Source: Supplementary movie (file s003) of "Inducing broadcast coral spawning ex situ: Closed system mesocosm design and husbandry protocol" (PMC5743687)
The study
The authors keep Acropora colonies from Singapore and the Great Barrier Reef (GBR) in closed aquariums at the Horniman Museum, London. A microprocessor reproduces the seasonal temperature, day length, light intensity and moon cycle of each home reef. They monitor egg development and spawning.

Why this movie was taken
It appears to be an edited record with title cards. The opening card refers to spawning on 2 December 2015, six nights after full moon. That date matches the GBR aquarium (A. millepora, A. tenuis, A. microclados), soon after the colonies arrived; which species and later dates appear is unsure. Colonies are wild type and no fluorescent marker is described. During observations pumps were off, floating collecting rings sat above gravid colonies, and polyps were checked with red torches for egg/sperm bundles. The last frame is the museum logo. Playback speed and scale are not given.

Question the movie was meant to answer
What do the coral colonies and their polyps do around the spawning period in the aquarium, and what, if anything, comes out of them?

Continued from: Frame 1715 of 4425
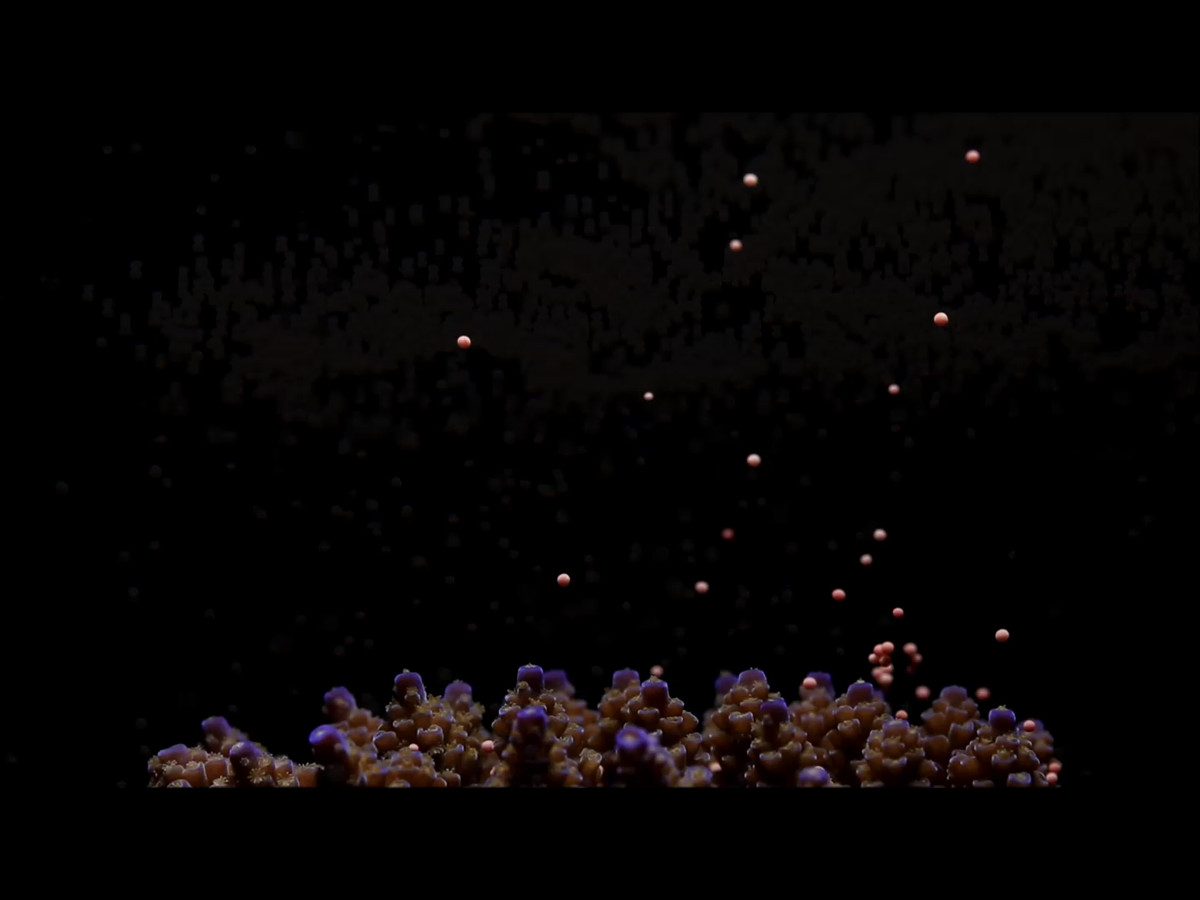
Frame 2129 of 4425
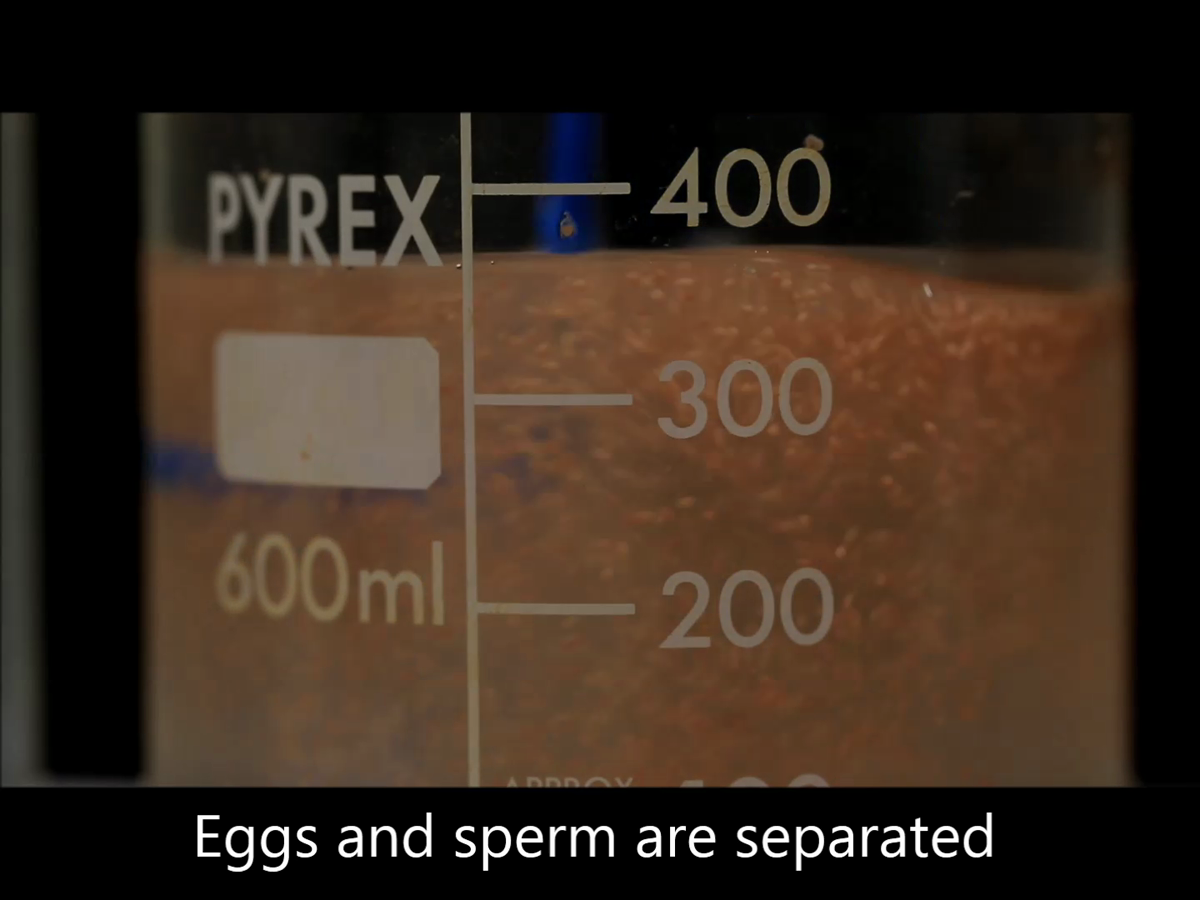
Mucus tethers now look like a real brake on release. In the pigmented-tip colony, a tight cluster hangs almost fixed above the branches while single bundles climb freely past it. In a following view almost every bundle, including a cluster and a vertical chain of four, hovers more than ten times slower than the few that rise normally. Near-simultaneous release alone would not hold buoyant bundles in place, so threads to the colony, or heavy mucus that cancels their lift, are more likely, though no thread is resolved.

The bundles then pass from natural rise to handling by people, and the caption says eggs and sperm are being separated. The beaker first holds a dense floating layer over clearer water, as expected for lipid-rich eggs. A stirring rod sends a haze, then a plume of particles, downward until they fill the water. Stirring, not sinking, therefore spreads them, and the shear probably helps break the mucus binding eggs to sperm.

Judged against a beaker of ordinary width, about 9 cm, many particles are still near a millimetre across, so whole or partly broken bundles probably remain among single eggs. The haze clouding the water could be freed sperm, too small to see. Separation lets eggs from one colony meet sperm from another at a controlled dose; fertilization is not shown.

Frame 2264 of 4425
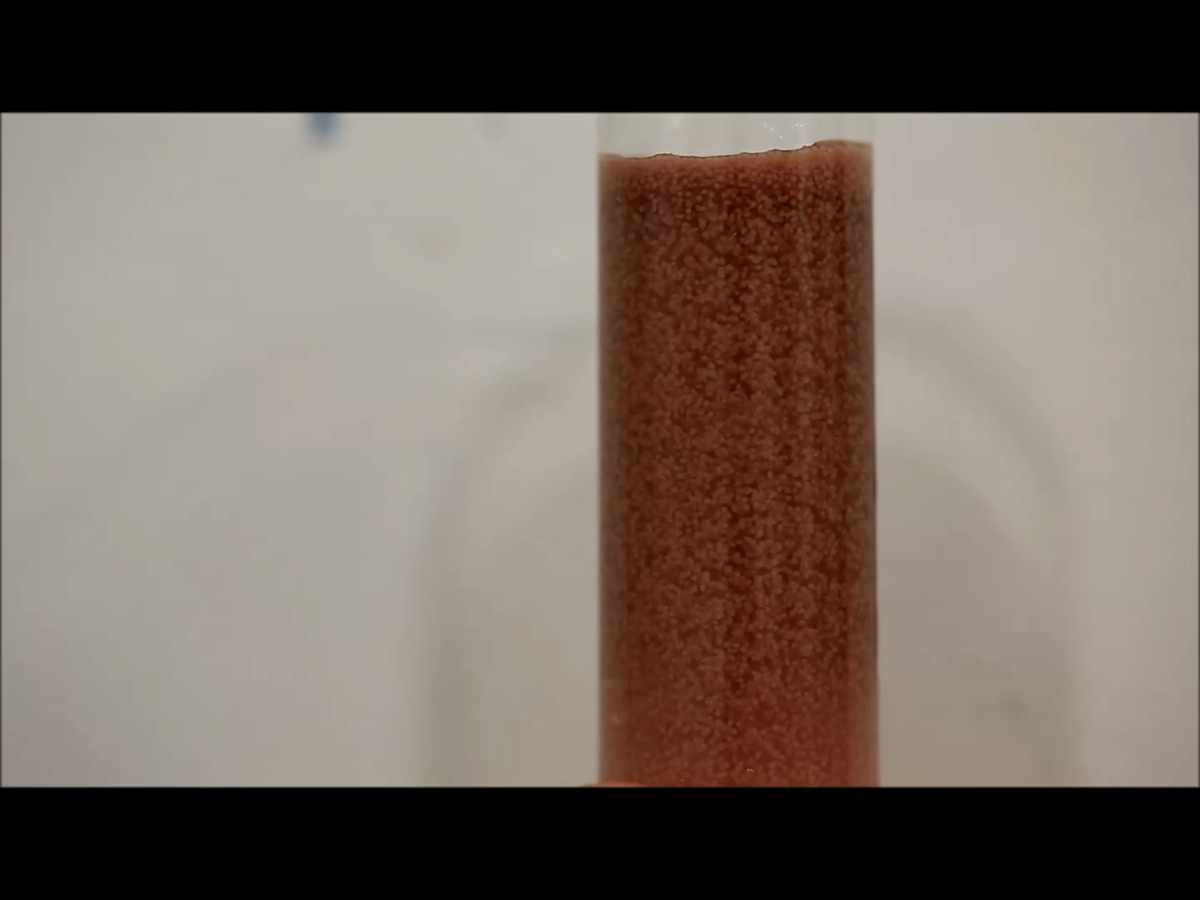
The bundle's construction is now visible: a single bundle, magnified, holds at least eight large pigmented eggs in a pale, cloudy mass. The eggs are probably rich in lipid, and the haze between them fits packed sperm and mucus, with feathery clumps lying free around the cluster. One egg at the edge barely touches its neighbours, so this bundle seems to be loosening. The picture stays unchanged while it is on screen, so it is probably a still and cannot show how fast break-up runs. The eggs are oval or flattened where they meet, as expected after packing inside a polyp; in other Acropora they round up in seawater.

The film then cuts to a cylinder packed with small, similar-sized bodies, most likely loose eggs gathered after separation. Their number shows how many eggs many bundles yield together. The cylinder's base is out of view, so their buoyancy cannot be judged, and neither remaining sperm nor fertilization can be seen.

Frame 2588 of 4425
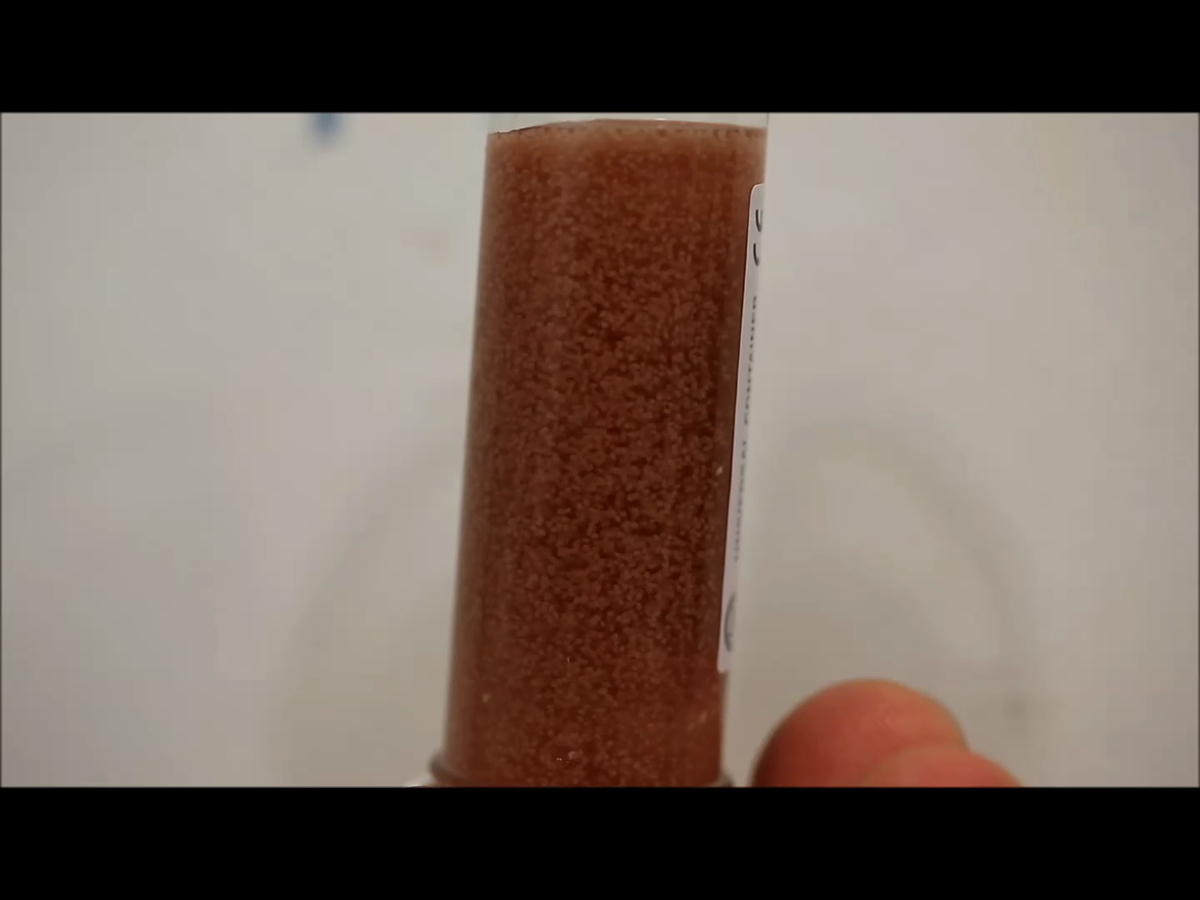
The eggs are now being used in controlled crosses: the caption says in vitro fertilisation, so people are choosing which colonies' gametes meet, a choice that surface mixing leaves largely to chance. The capped vial is turned end over end and back, twice, so that the air space moves from one end to the other and sweeps the eggs into motion each time. Left alone, lipid-rich eggs tend to pack upward, so this repeated gentle inversion would bring fresh water, and any sperm present, past eggs deep in the crowd. Sperm from another colony may already be in the vial, but none is seen being added; the turning could instead be finishing bundle break-up or rinsing.

Afterward the eggs still crowd the whole visible column as similar-sized bodies, with no clear water forming beneath them, so the suspension is too dense, or the wait too short, for flotation to show. The top stays hazy, possibly from mucus, sperm or fine bubbles. Fertilization is not visible; in other Acropora, first cleavage follows only after a couple of hours.

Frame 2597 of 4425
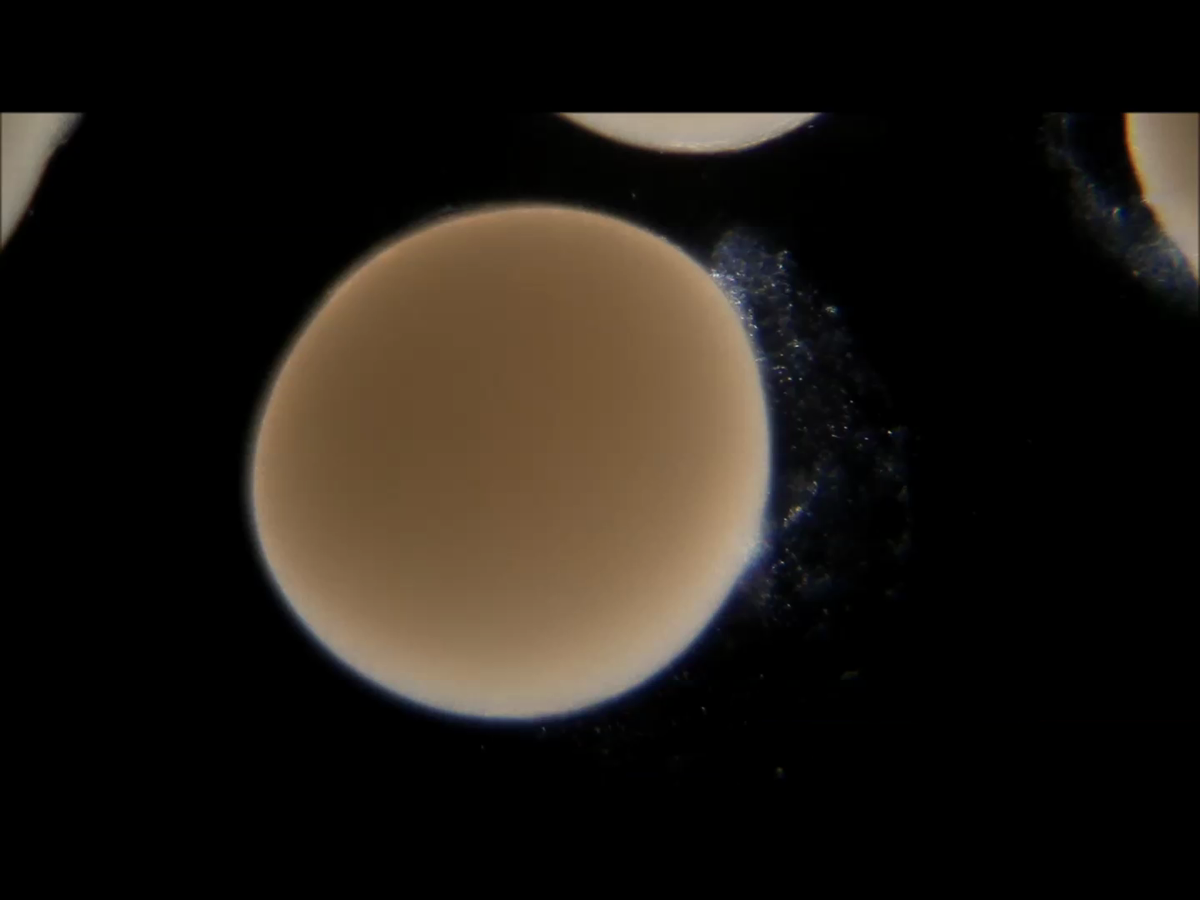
The eggs are now single and rounded up, and what looks like a cloud of sperm sits against one of them. Released from packing in the bundle, the egg has become nearly spherical, with a slight flattening on the side facing the cloud, and its neighbours lie clear of it. If it is about half a millimetre across, as in other Acropora, the cloud's finest glinting points are near the size of single sperm heads or small clumps.

The cloud hugs one side and is densest at the egg's surface, and a second egg has a similar patch. In other Acropora, eggs release substances that activate and attract sperm, which could explain this. Bundle mucus with trapped sperm or debris would look much the same, and over this brief view swimming is not resolved.

The egg's outline is smooth and undivided, so cleavage has not begun; whether a sperm has entered cannot be told. The cut hides the time since mixing.

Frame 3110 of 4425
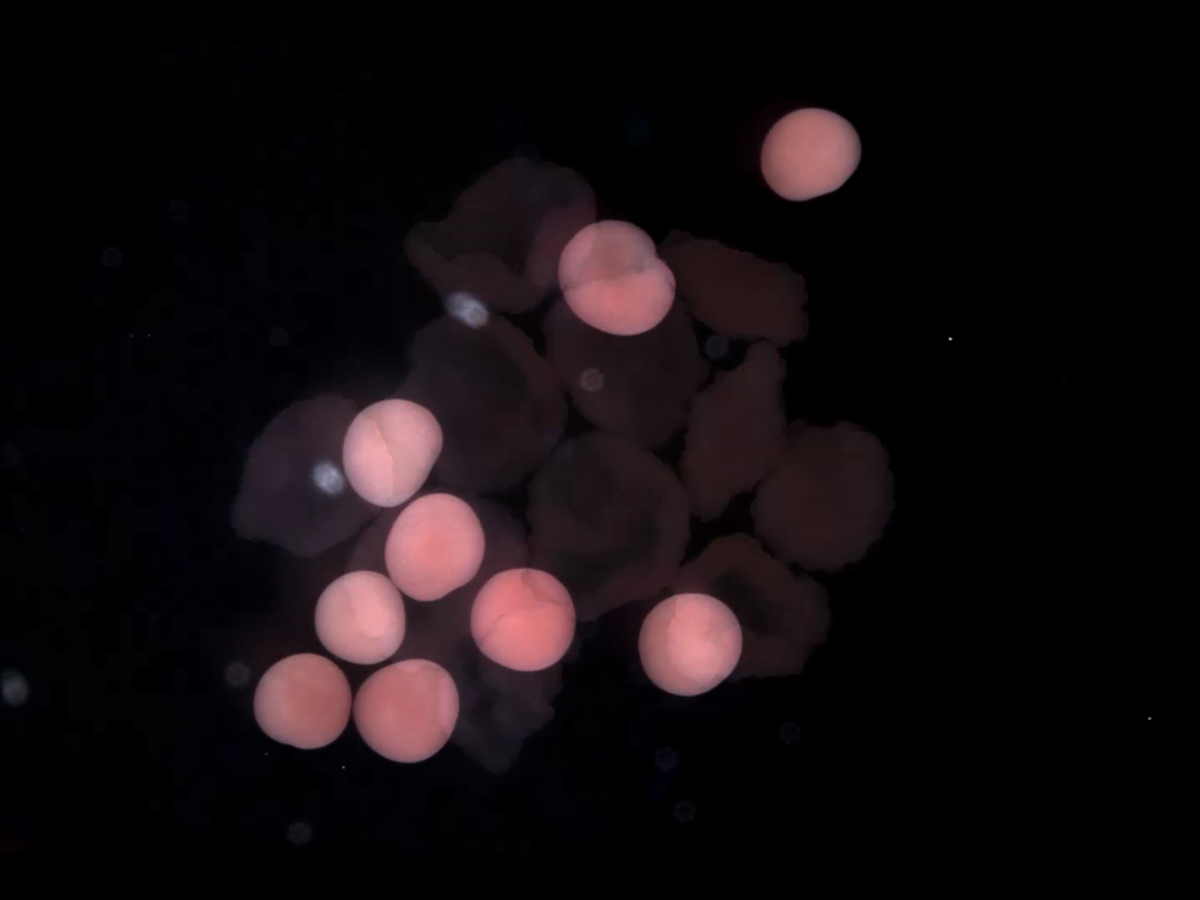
Fertilization has now succeeded, because most eggs have become dividing embryos. Beforehand, a closer view shows countless fine bodies crowding one egg's surface, and their pattern keeps reshuffling from moment to moment. Active sperm would do this, though flow or passive jostling is not excluded. In a second egg view the bodies are sparser and steadier, and a fan of fine filaments stands off the egg, possibly tails of sperm held at the surface. Entry itself is not seen.

In the first embryos, some have a furrow cutting in from one side, making them C-shaped, while others have two or four lobes. In other Acropora, this furrow starts at the animal pole, near the nucleus. Next come knobbly balls of many small cells: the egg's stored yolk is partitioned without obvious growth. A few pale, smooth bodies stay undivided, probably unfertilized or dead eggs.

The flattened, ragged embryos that follow fit the "prawn chip", a bilayer that typically forms in Acropora before turning into a sphere with a pore in its side (PMC3867500). The bright, rounded embryos now replacing them fit that next, gastrulating stage; the seams across them come from the dissolve and are not folds. The caption gives four days overall; the cuts hide each stage's duration and whether these are the same embryos.

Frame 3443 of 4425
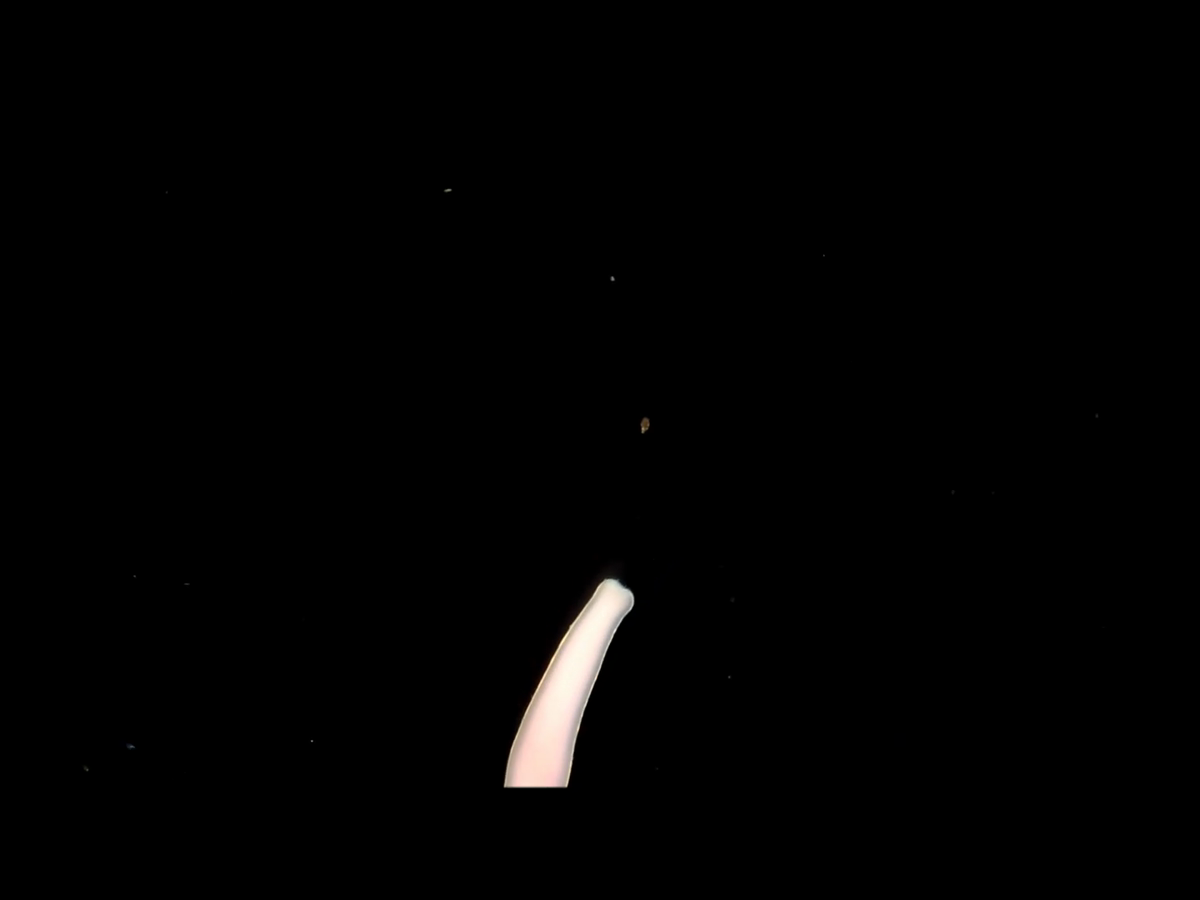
The embryos have become swimming larvae (planulae), completing the path from spawned gametes to a dispersing stage. First come mostly smooth spheres, a few with a small notch in one side. That fits a closing blastopore, since in Acropora the rounded embryo's pore shuts as gastrulation ends and swimming begins at about that time (PMC3867500). Ovals and pear shapes follow, already drifting and turning slightly, then slender larvae. Elongation probably comes mostly from cell rearrangement and shape change, fuelled by yolk. The paler rim around a pigmented core fits ectoderm around yolk-rich endoderm.

The last larva travels with its broad end leading and begins to leave the view, curving its body on the way. In other Acropora, the broad aboral end leads and carries sensory cells later used in choosing a settlement site; the notch at the trailing narrow end is probably the mouth. Cilia, too fine to see, probably drive it, since nearby specks scarcely move.

Several larvae hardly move and a few are stubby or lobed, so development is uneven or some are abnormal. Cuts hide the timing; settlement is not shown.

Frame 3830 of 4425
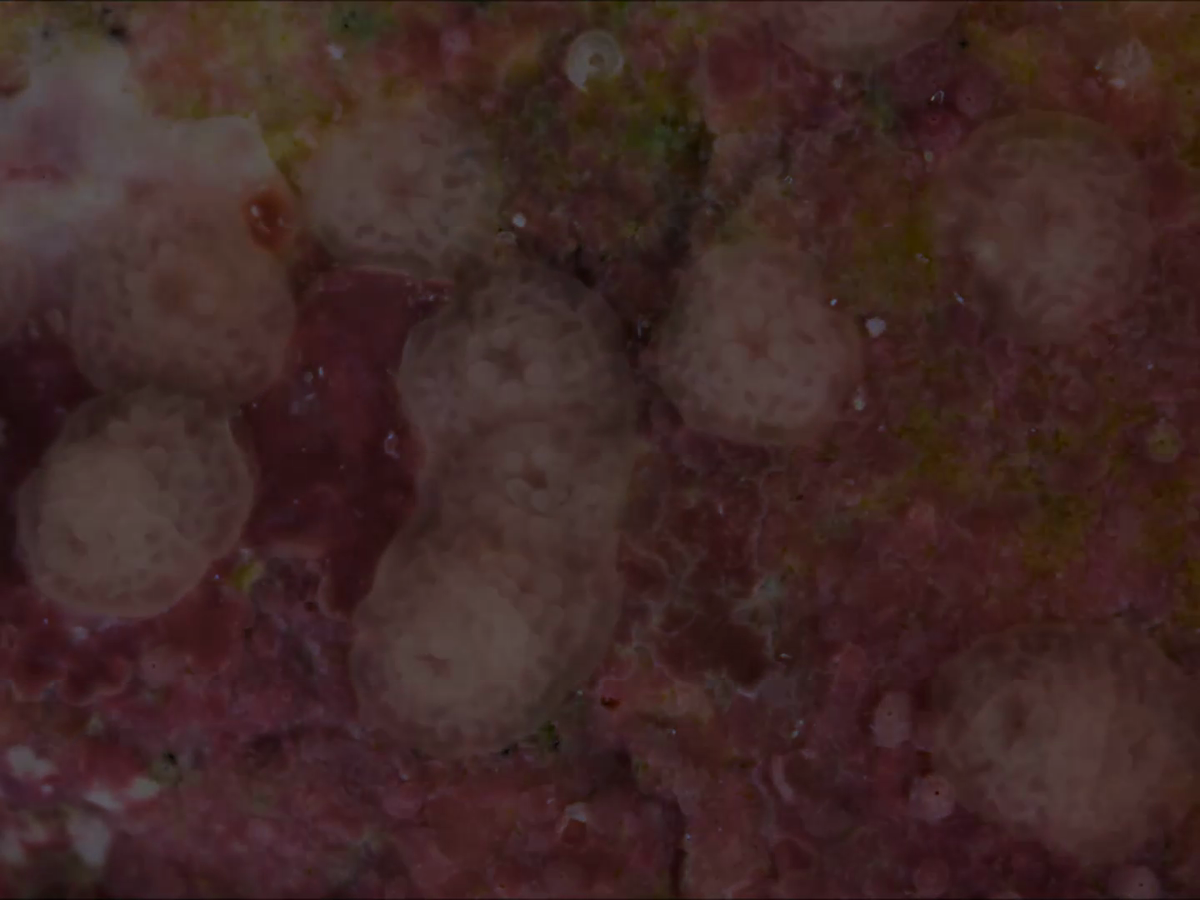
The larvae have given up swimming for life on the rock, and some have become primary polyps, the founders of new colonies. The settlement view appears to be a still, but it catches several postures: elongated bodies lie at the rock surface, one stands with its broad end down, and another is a flattened disc. That fits attachment by the broad aboral end followed by flattening, though these are different individuals. The rock's crust looks like coralline algae, which in other Acropora, with its bacteria, triggers settlement and metamorphosis.

In the next view, also unchanging apart from a fade, the polyps are rounded with central mouths. Their mesh-like texture is probably tissue over a new porous skeleton, and the bumps around some mouths may be withdrawn tentacles. Three mouths share one continuous outline, probably larvae that settled together and fused, though budding is possible. Their pallor suggests few algal symbionts, which Acropora usually acquires from the surroundings. Elapsed time and survival are not shown.

